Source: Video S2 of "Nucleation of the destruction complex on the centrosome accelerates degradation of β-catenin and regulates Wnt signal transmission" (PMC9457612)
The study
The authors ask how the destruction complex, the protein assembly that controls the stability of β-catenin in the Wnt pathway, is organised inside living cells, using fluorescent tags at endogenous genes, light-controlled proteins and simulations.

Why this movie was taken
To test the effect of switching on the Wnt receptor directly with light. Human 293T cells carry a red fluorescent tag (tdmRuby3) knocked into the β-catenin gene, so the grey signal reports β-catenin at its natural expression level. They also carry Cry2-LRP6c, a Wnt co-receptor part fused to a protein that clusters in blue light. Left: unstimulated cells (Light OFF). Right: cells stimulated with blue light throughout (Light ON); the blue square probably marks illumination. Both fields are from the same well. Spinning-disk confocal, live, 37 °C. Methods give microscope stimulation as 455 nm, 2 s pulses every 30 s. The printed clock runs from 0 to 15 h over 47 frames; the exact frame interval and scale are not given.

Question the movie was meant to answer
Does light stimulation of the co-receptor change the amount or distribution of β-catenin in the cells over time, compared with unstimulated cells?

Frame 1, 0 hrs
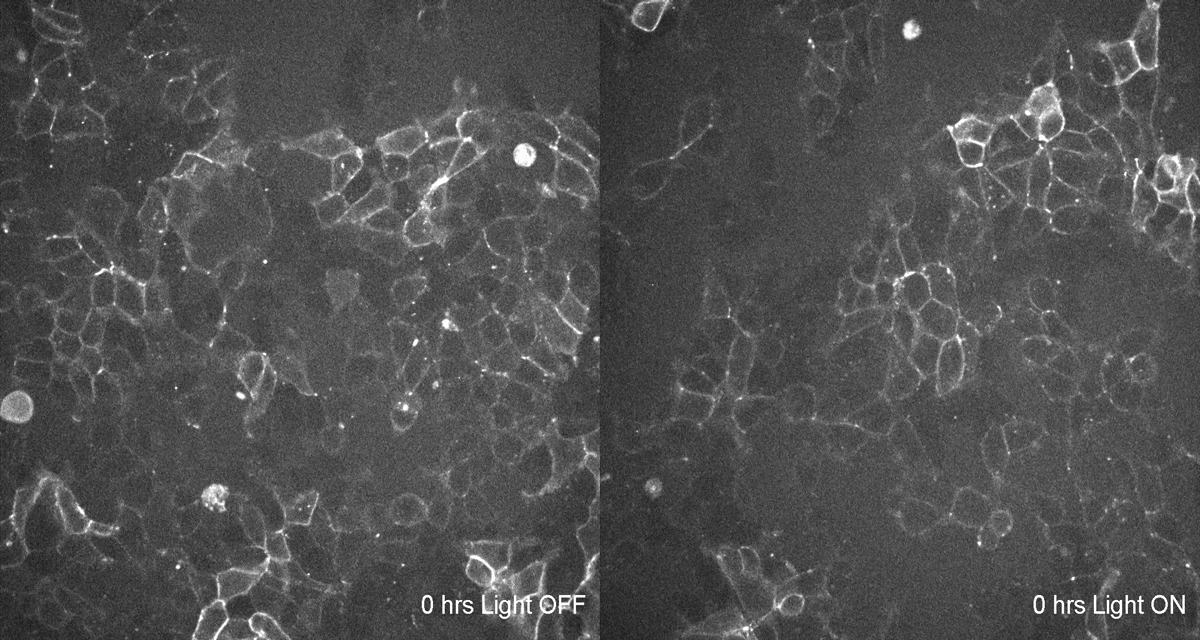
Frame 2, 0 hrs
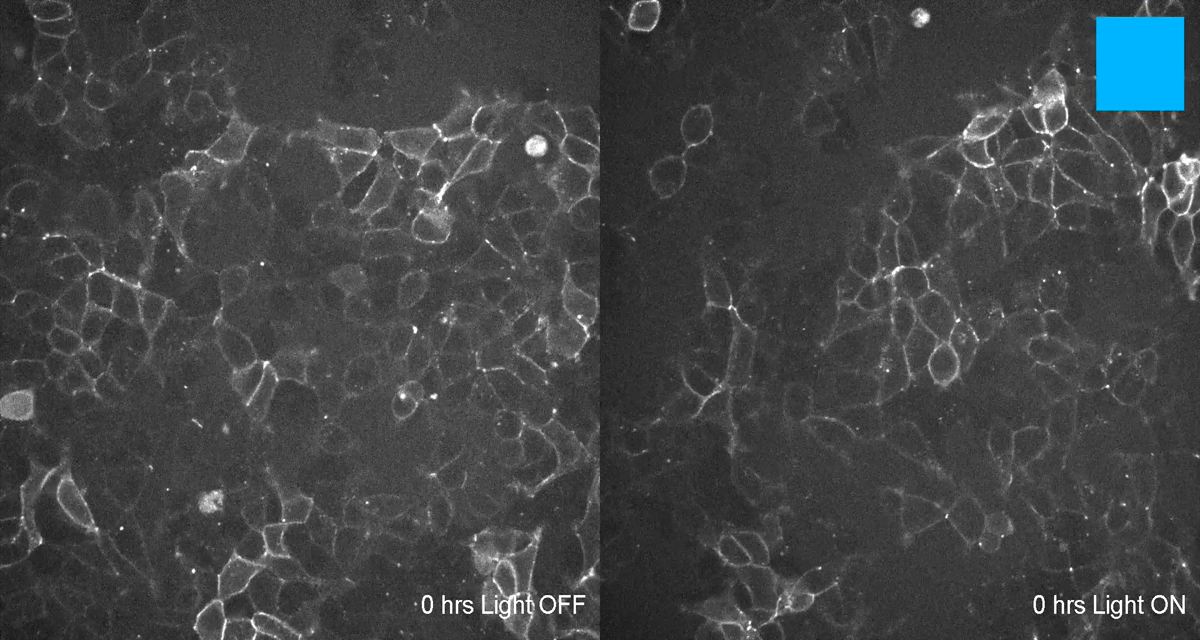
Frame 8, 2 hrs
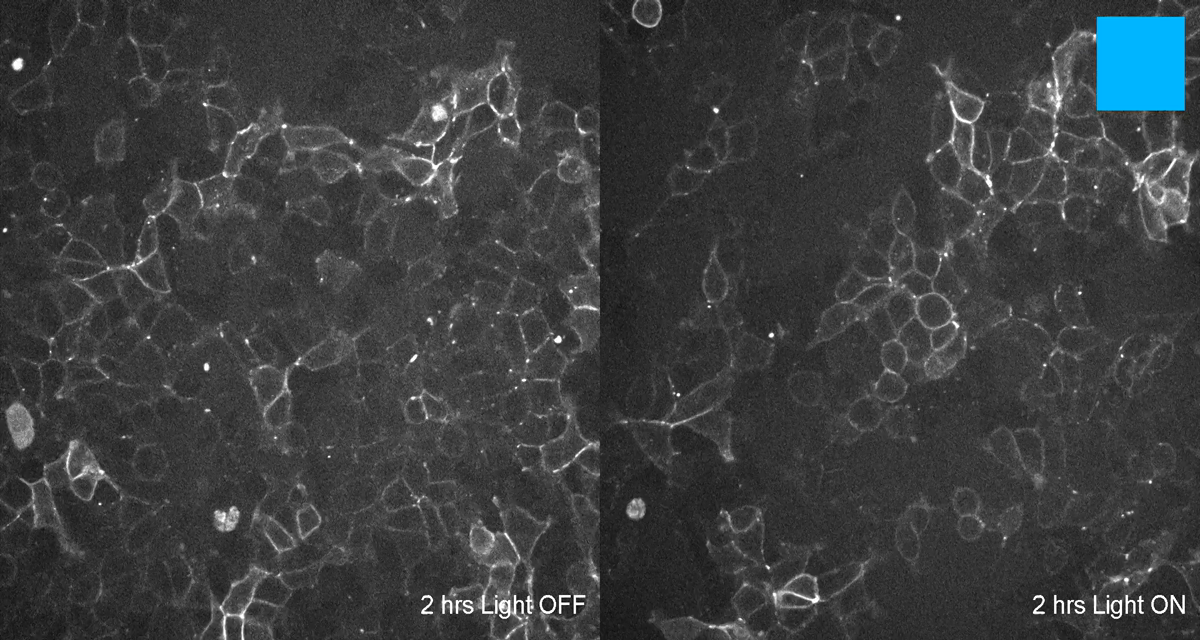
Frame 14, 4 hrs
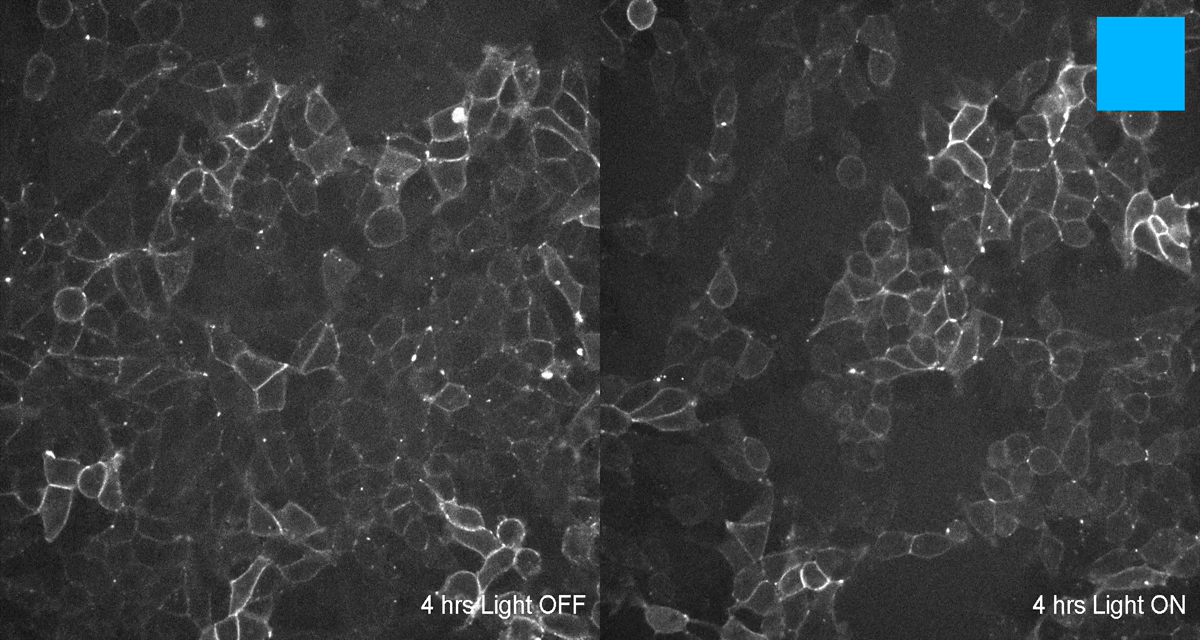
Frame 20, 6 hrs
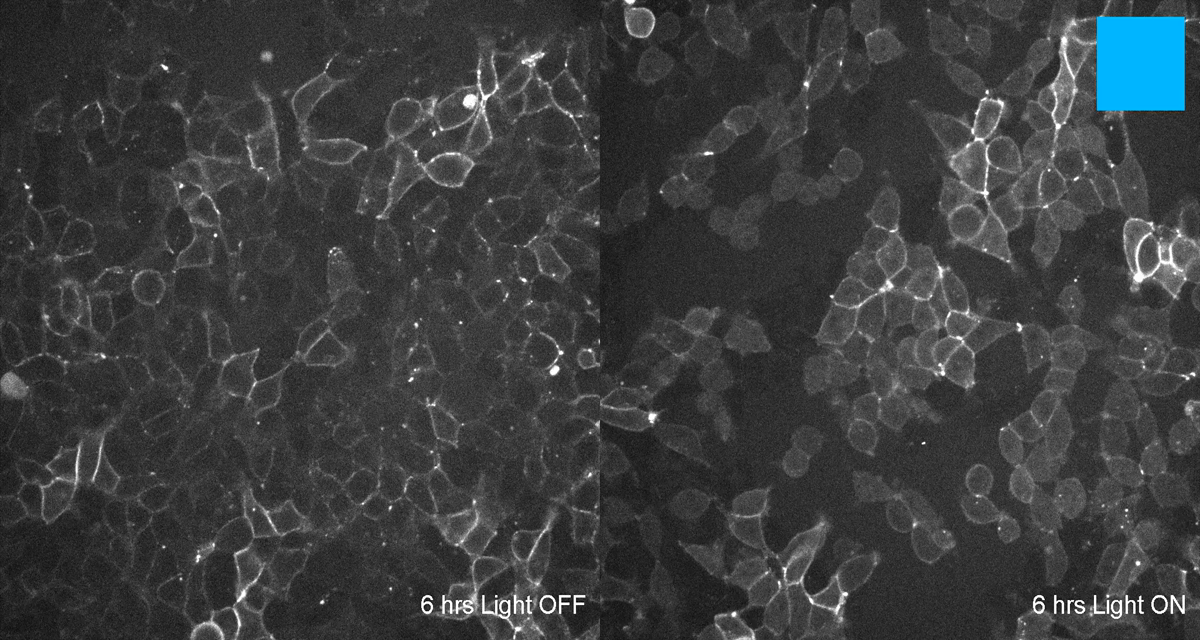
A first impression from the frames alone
Β-catenin puncta become scarce in lit cells as the diffuse pool grows. Seen: bright isolated spots are common in both fields early, thin out in the lit field from about 4-6 h and are rare by 12 h, while the unlit field keeps many. Inference: if these are destruction-complex condensates, receptor clustering either dissolves them, empties them of β-catenin or recruits their scaffold to the membrane. The loss is gradual and tracks the rise rather than preceding it by hours. Rising cytoplasmic signal could hide the dimmest spots, but not the brightest ones.

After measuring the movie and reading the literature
Switching on Wnt receptor removes β-catenin spots
In one light-stimulated field, small bright β-catenin spots became scarce over 15 hours as diffuse β-catenin built up, far more than in the unlit field; the source paper already plots and explains this.

What cannot be tested here comes first: only β-catenin is tagged, so the movie cannot say what each spot is, or whether a condensate dissolves or merely loses β-catenin. I also did not follow single cells.

What is seen is one lit field against one unlit field. Isolated spots in the lit field fall from 60.6 to 16.5 per frame, and in the unlit field from 72.6 to 59.3. Divided into areas, 14 of 18 lit tiles lose more than half their spots, against 6 of 18 unlit. The observation is confirmed, but some measurements narrow it. Away from cell borders the unlit field also loses 35% (lit 78%), and four lit tiles kept most of their spots although their cytoplasm brightened.

Masking is real but too small. Artificial spots implanted in lit cells are found about 60% of the time early and 40-50% late, leaving a corrected loss of 61-65%. Cells rounding up removes some contact and fibre dots, yet off-border spots fall as steeply.

Other movies give no independent repeat. S3 shows the same lit cells, where the authors' arrows thin out by 6-9 h. In S1, with the GSK3 inhibitor CHIR, my spot count does not fall; the movie centres on a resistant cell and its late frames are noisy, so this decides little, but it does not help.

The interpretation is partly supported. The paper places β-catenin, GSK3β, CK1α and Axin1 puncta at the centrosome, so interior perinuclear spots are plausibly destruction-complex condensates; that does not extend to every dot I counted. On timing the reader said the loss tracks the rise. Whole-field half-times overlap, but half-loss came before half-rise in 11 of 14 tiles, and before even a 20% rise in 9. Because detection dips early and tiles mix cells, this only leans towards the authors, who say dissolution nearly always came first.

The finding is not new. Fig. 1H plots the fraction of cells with puncta over 16 h in 12 fields per condition; the text cites Movies S2 and S3, raises the masking caveat, and the S3 legend names the dissolution. Fig. S1 gives the CHIR counterpart. The nearest outside paper opened shows Wingless dimming Axin puncta and moving them to the membrane in fly embryos; another found no visible β-catenin puncta in human cells. My masking control and tile timing only refine the published claim. The open question is whether Axin or GSK3 puncta persist in lit cells; Figs 1, 2, 4, S1 and S2 do not show it.

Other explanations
1) Masking by brighter cytoplasm. For: lit recall falls from about 0.6 to 0.4-0.5. Against: too small for a 73% loss; the brightest class also falls threefold. Contributes; sole cause 0.05.
2) Client loss: β-catenin leaves a persisting scaffold. For: only β-catenin is imaged. Against: nothing here. About 0.3 as the precise mechanism; a version of the best explanation, not exclusive of it.
3) Rounding and retraction removes contact, fibre and debris dots. For: lit cells round up and separate, and many counted dots lie on borders. Against: off-border spots fall as much (-78%), S3 interior arrows are lost, and the paper scores cells with puncta. Contributes to the raw count; main cause 0.15.
4) Blue-light toxicity or bleaching. For: rounding; no blue light on cells lacking Cry2-LRP6c was seen in this experiment. Against: Wnt-3a reduces puncta (Fig. 1C); red diffuse signal rises; blue light on Opto-GSK3 cells without Wnt gives no β-catenin rise (Fig. 4E), though puncta are not counted there. 0.07.
5) Time, growing density or bleaching independent of light. For: unlit off-border spots fall 35%. Against: lit loss is much larger. Explains part; sole cause 0.03.
6) Recruitment to membrane signalosomes, as for Axin in Drosophila (PMC5912785). Not testable: membrane β-catenin here is largely adhesive. 0.1, overlaps the best explanation.

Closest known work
Nearest: PMC9457612 (source; opened). Same movie and claim, over 12 fields. Differs: authors count cells with puncta, I count isolated spots. Left as new: only my masking control and tile timing, which refine and do not change the claim.
PMC5912785 (opened in part): Drosophila embryos; Wingless recruits Axin:APC2 puncta to the membrane, they dim and cytoplasmic Axin rises. Differs in protein, organism and expression.
PMC8341982 (opened in part): endogenous SGFP2-CTNNB1 in human cells; imaging does not visualise puncta. A contrast.
PMC9565305 (commentary): not in the open collection.
PMC7562749, PMC4568445: seen only in search listings, not opened.

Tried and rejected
First counting and spike-in script gave no output and was rewritten. Without the isolation filter the lit fall is weaker (88 to 59, f1 to f47; unlit 128 to 133). Automatic S3 arrow counts fail late. S1 was counted and showed no fall with CHIR; my earlier impression by eye that CHIR cells lack spots is not supported by count. Whole-field half-times suggested overlap of loss and rise; tiles point to loss first. The early onset near 2.6 h is not relied on because recall dips there. Single-cell tracking was not done: cells move far between frames about 20 min apart.

